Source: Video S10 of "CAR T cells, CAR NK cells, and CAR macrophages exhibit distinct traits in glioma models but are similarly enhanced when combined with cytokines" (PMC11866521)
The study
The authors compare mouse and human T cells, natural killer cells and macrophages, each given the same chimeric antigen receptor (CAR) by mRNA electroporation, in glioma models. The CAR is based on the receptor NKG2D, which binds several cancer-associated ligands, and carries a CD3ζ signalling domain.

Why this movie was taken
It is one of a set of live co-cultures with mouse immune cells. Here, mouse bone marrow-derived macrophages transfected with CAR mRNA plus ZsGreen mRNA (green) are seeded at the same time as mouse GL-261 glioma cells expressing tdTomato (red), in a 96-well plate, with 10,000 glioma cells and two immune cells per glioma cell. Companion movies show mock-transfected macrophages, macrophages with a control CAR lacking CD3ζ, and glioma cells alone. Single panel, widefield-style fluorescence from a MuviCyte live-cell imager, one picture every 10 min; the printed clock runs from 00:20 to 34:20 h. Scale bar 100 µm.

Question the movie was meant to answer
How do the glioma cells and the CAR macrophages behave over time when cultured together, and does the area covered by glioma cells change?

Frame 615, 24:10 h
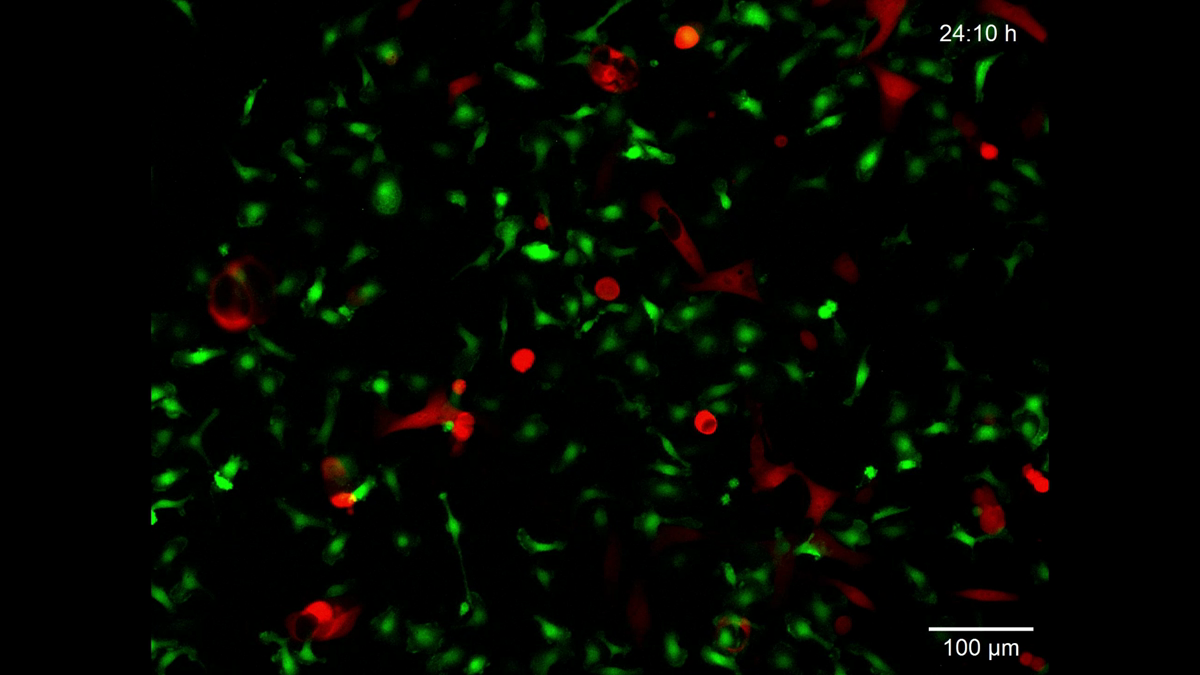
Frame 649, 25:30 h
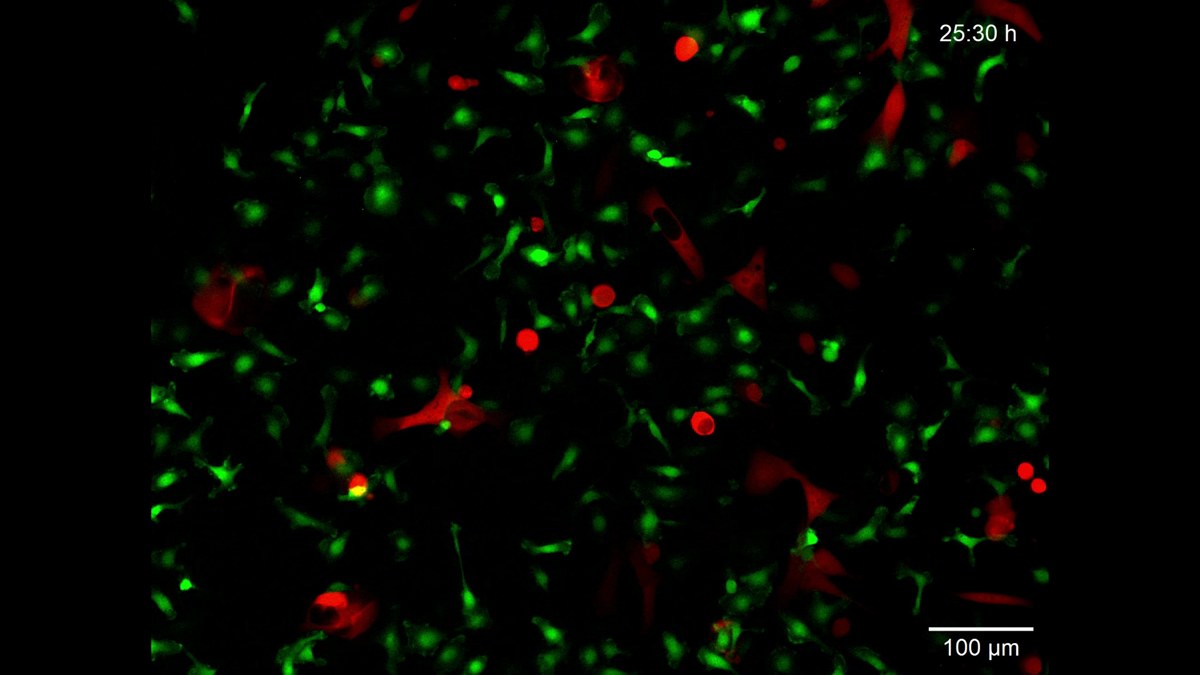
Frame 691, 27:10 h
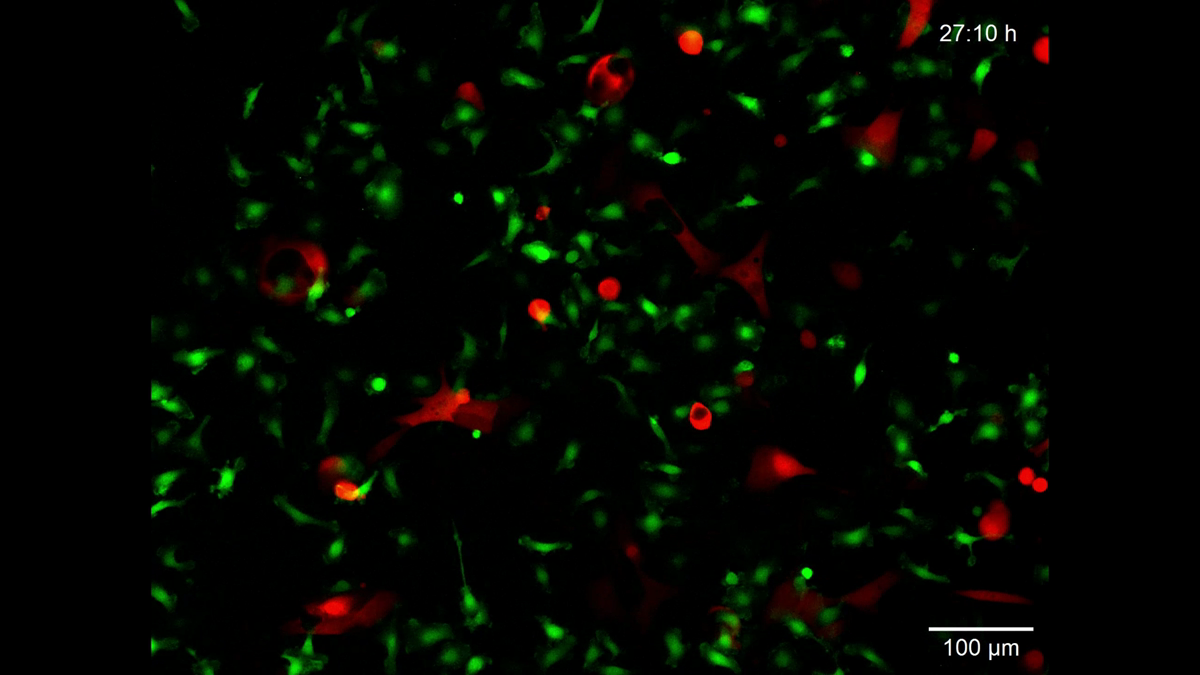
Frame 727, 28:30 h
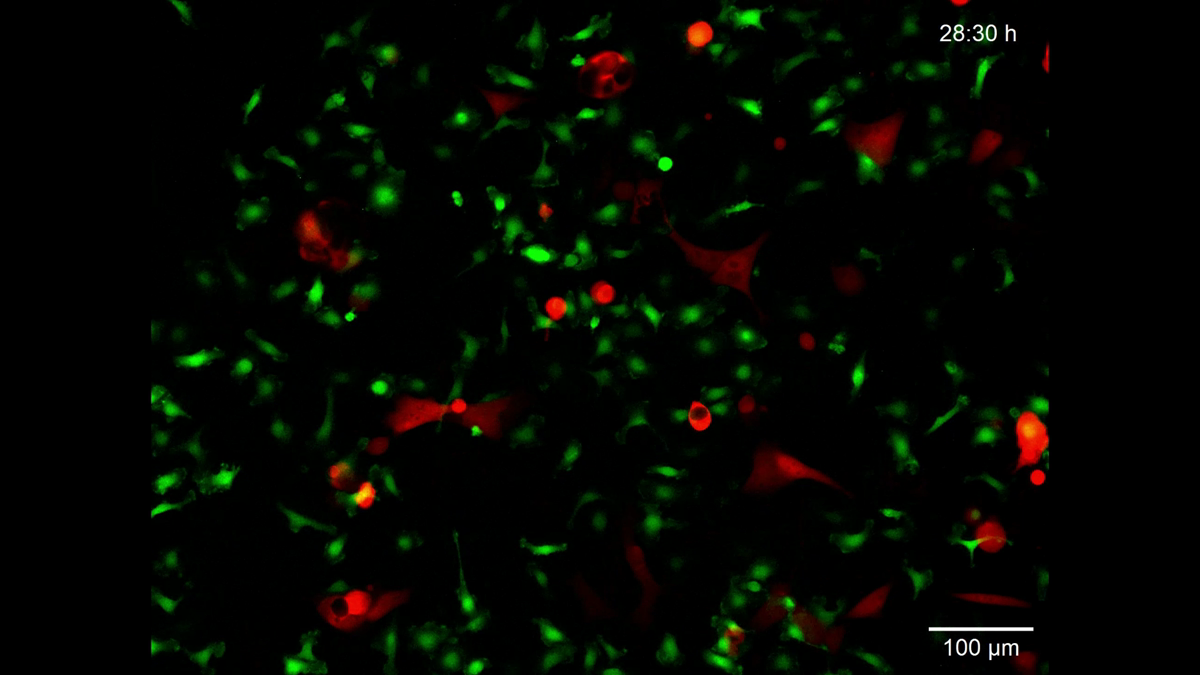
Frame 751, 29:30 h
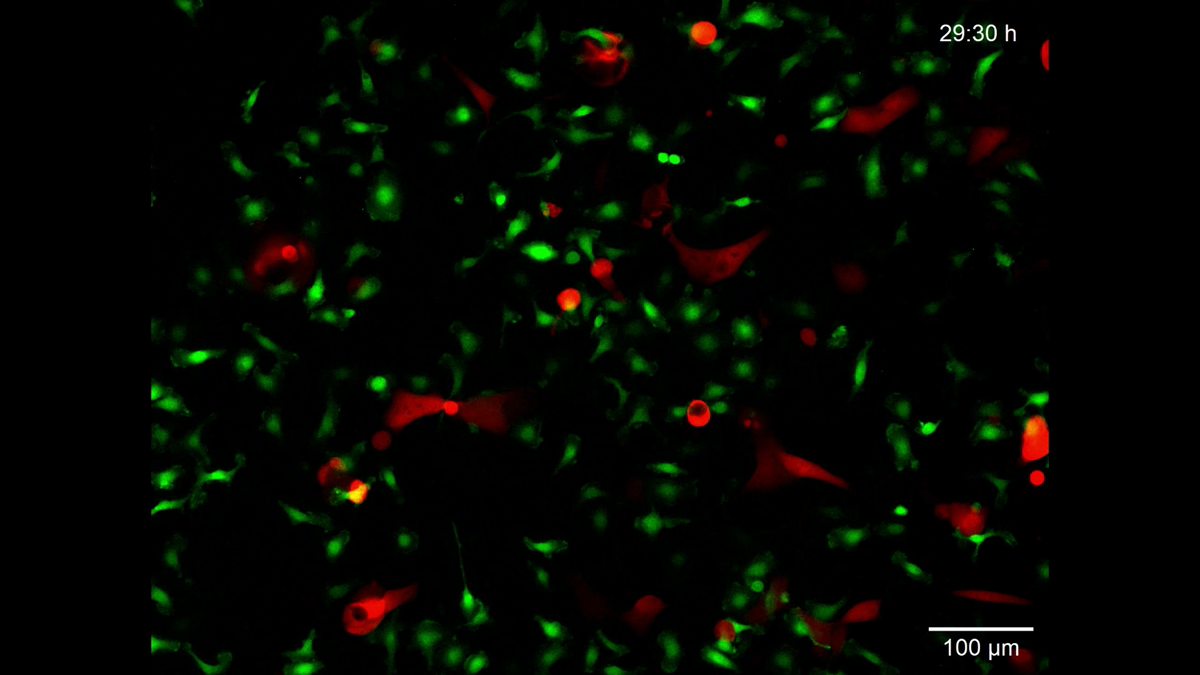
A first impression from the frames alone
Small tdTomato fragments stay beside the macrophage after its long grip fades: candidate trogocytosis. Seen: a sharp-edged zone of shared tdTomato and ZsGreen caps the glioma cell from about 24:10, is strongest around 24:30-29:30, and fades by 32:20. Tiny tdTomato specks lie next to the contact during the hold. From about 31:20 to 34:20, specks lie against or within the macrophage outline while the main glioma body remains large. Established: macrophages and NK cells can take bites of targets through trogocytosis. Inference: this CAR contact may remove pieces without killing the cell. It would be an outcome missed by scoring whole-cell engulfment, and could also strip ligand from the target. Stacking and pre-existing debris are not excluded.

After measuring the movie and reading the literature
Macrophage ends up beside an already shed fragment
In one cell pair, a small red piece that ends up beside a CAR macrophage resembles one that was already on the glioma cell, away from that macrophage, before the long grip began, so it is not shown to be a bite, and macrophages without a signalling CAR also hold red pieces for hours.

What cannot be said comes first. This is one event in one field. Entry into the macrophage, membrane transfer, ligand stripping and dependence on CAR signalling need z-stacks, a membrane label and flow cytometry, and none can be tested here. Co-movement of the late speck with the macrophage was tested and failed (step r = 0.10).

The specks are real. Overlap of macrophage and glioma cell starts at frames 593-601, a little before the stated 24:10, nearly vanishes at 765-795, returns, and is at most 4 px from 851. The macrophage outline runs on across the red cell, as expected for two stacked cells.

The speck's history speaks against a bite in this hold. At 577-601 a speck is found in 5 of 7 pictures, always nearer the glioma cell (3-6 px) than the macrophage (13-34 px). Through 687 it stays within 9 px of the glioma body in 22 of 22 detections from 27 pictures. In the final phase, 787-877, it is within 4 px of the macrophage in 22 of 22 pictures, while the glioma body is 5-26 px away.

Several measurements weaken this. The speck is not found at 593-597, just as overlap begins. In 10 of 22 detections up to 687 it is also within 4 px of the macrophage. At 691-781 a candidate is found in only 8 of 22 pictures. One continuous object is therefore an inference. The same macrophage group overlapped the red cell earlier (104-178 px at 487-503), just before it split and showed buds at 507-521. A piece loosened then remains possible.

Uptake is not shown: green at the late speck is low in 14 of 22 pictures, high in 8 of 22, and red does not steadily fall.

Controls make the event ordinary. Glioma cells alone have 16-23 specks per frame. Viewed examples of red pieces held for hours occur with mock (1) and CARΔ(CD3ζ) (2) macrophages. Long tracks near green number 5 with CAR, 9 mock, 5 CARΔ and 0 in glioma alone, above chance in each macrophage movie. This argues against CAR specificity but does not separate capture from adhesion or biting.

Figure 1 and Figure S2 plot confluence, lysis, cell number, CD86/CD206 and baseline Rae-1, not fragments. Non-lethal CAR-macrophage trogocytosis with antigen loss is already published (PMC13050468), as are CAR bites (PMC6008046).

Best reading, about 65%: pre-existing bud or debris passed to, or stuck on, a neighbouring macrophage. Low interest.

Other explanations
1. Piece produced or loosened by the macrophage in the EARLIER contact (about 431-511) and left on the target: about 10%. For: overlap 104-178 px at 487-503, then buds at 507, 511 and 521, 4 specks; a small dim red lobe lies at the contact at 431. Against: the red body splits into two balls at that time, and the piece stayed on the target.
2. Bite during the 24-30 h hold: about 8%. For: speck over or beside the macrophage from 691, target body remains; CAR bites above 1 µm are known. Against: speck present in 5 of 7 pictures at 577-601; internalisation not seen.
3. Different or drifting debris rather than the same piece: about 17%. For: debris is common, gaps in 5 of 27 and about 14 of 22 pictures. Against: two-lobed shape at 691-697 and again at the end.
4. Codec or display artefact: rejected for the speck (22 of 22 late pictures). Clipping may sharpen the cap (blocky patch at 801).

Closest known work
PMC13050468 (opened, passages read) is nearest: GFP CD3ζ-CAR macrophages take CD5-mCherry from tumour cells and release them, with reversible antigen loss. Same: CAR macrophage, live imaging, non-lethal contact. Differs: human iPSC macrophages, CD5, labelled antigen.
PMC6008046 (opened, passages read): CAR-P macrophages internalise bites of Raji cells, dependent on the signalling domain; their CD3ζ receptor drove bead engulfment. Differs: fast confocal imaging, internalisation shown, signalling-dead control.
PMC3022012 (opened, passages read): rituximab trogocytosis as submicron puncta.
Search abstracts only: PMC12716991 (target cortical tension), PMC7614509 (macrophages capture apoptotic fragments).
Left as new: only one unresolved NKG2D-CAR/glioma example; no new principle.

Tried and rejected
Co-movement of the late speck with the macrophage failed: step correlation 0.10 over 22 pictures. The early 0.73 versus 0.14 contrast is weak evidence because the macrophage barely moves and some steps span missing pictures.
Single-frame counts of specks in green (0-2 in main, chance 0.4-0.8) cannot separate conditions.
Long-track search (a check returned nothing, rerun) recovered the late part of the target event, so it can detect retention: CAR 5 tracks (chance 1.6), mock 9 (1.8), CARΔ 5 (0.7), glioma alone 0 (0.2). Many tracks touch the picture edge; one field each. The CAR excess is no larger than in the mock, so no CAR specificity; equally, retention above chance in all three macrophage movies fits generic macrophage uptake and does not show my passive reading.
Loss of glioma area: not seen, weak test.

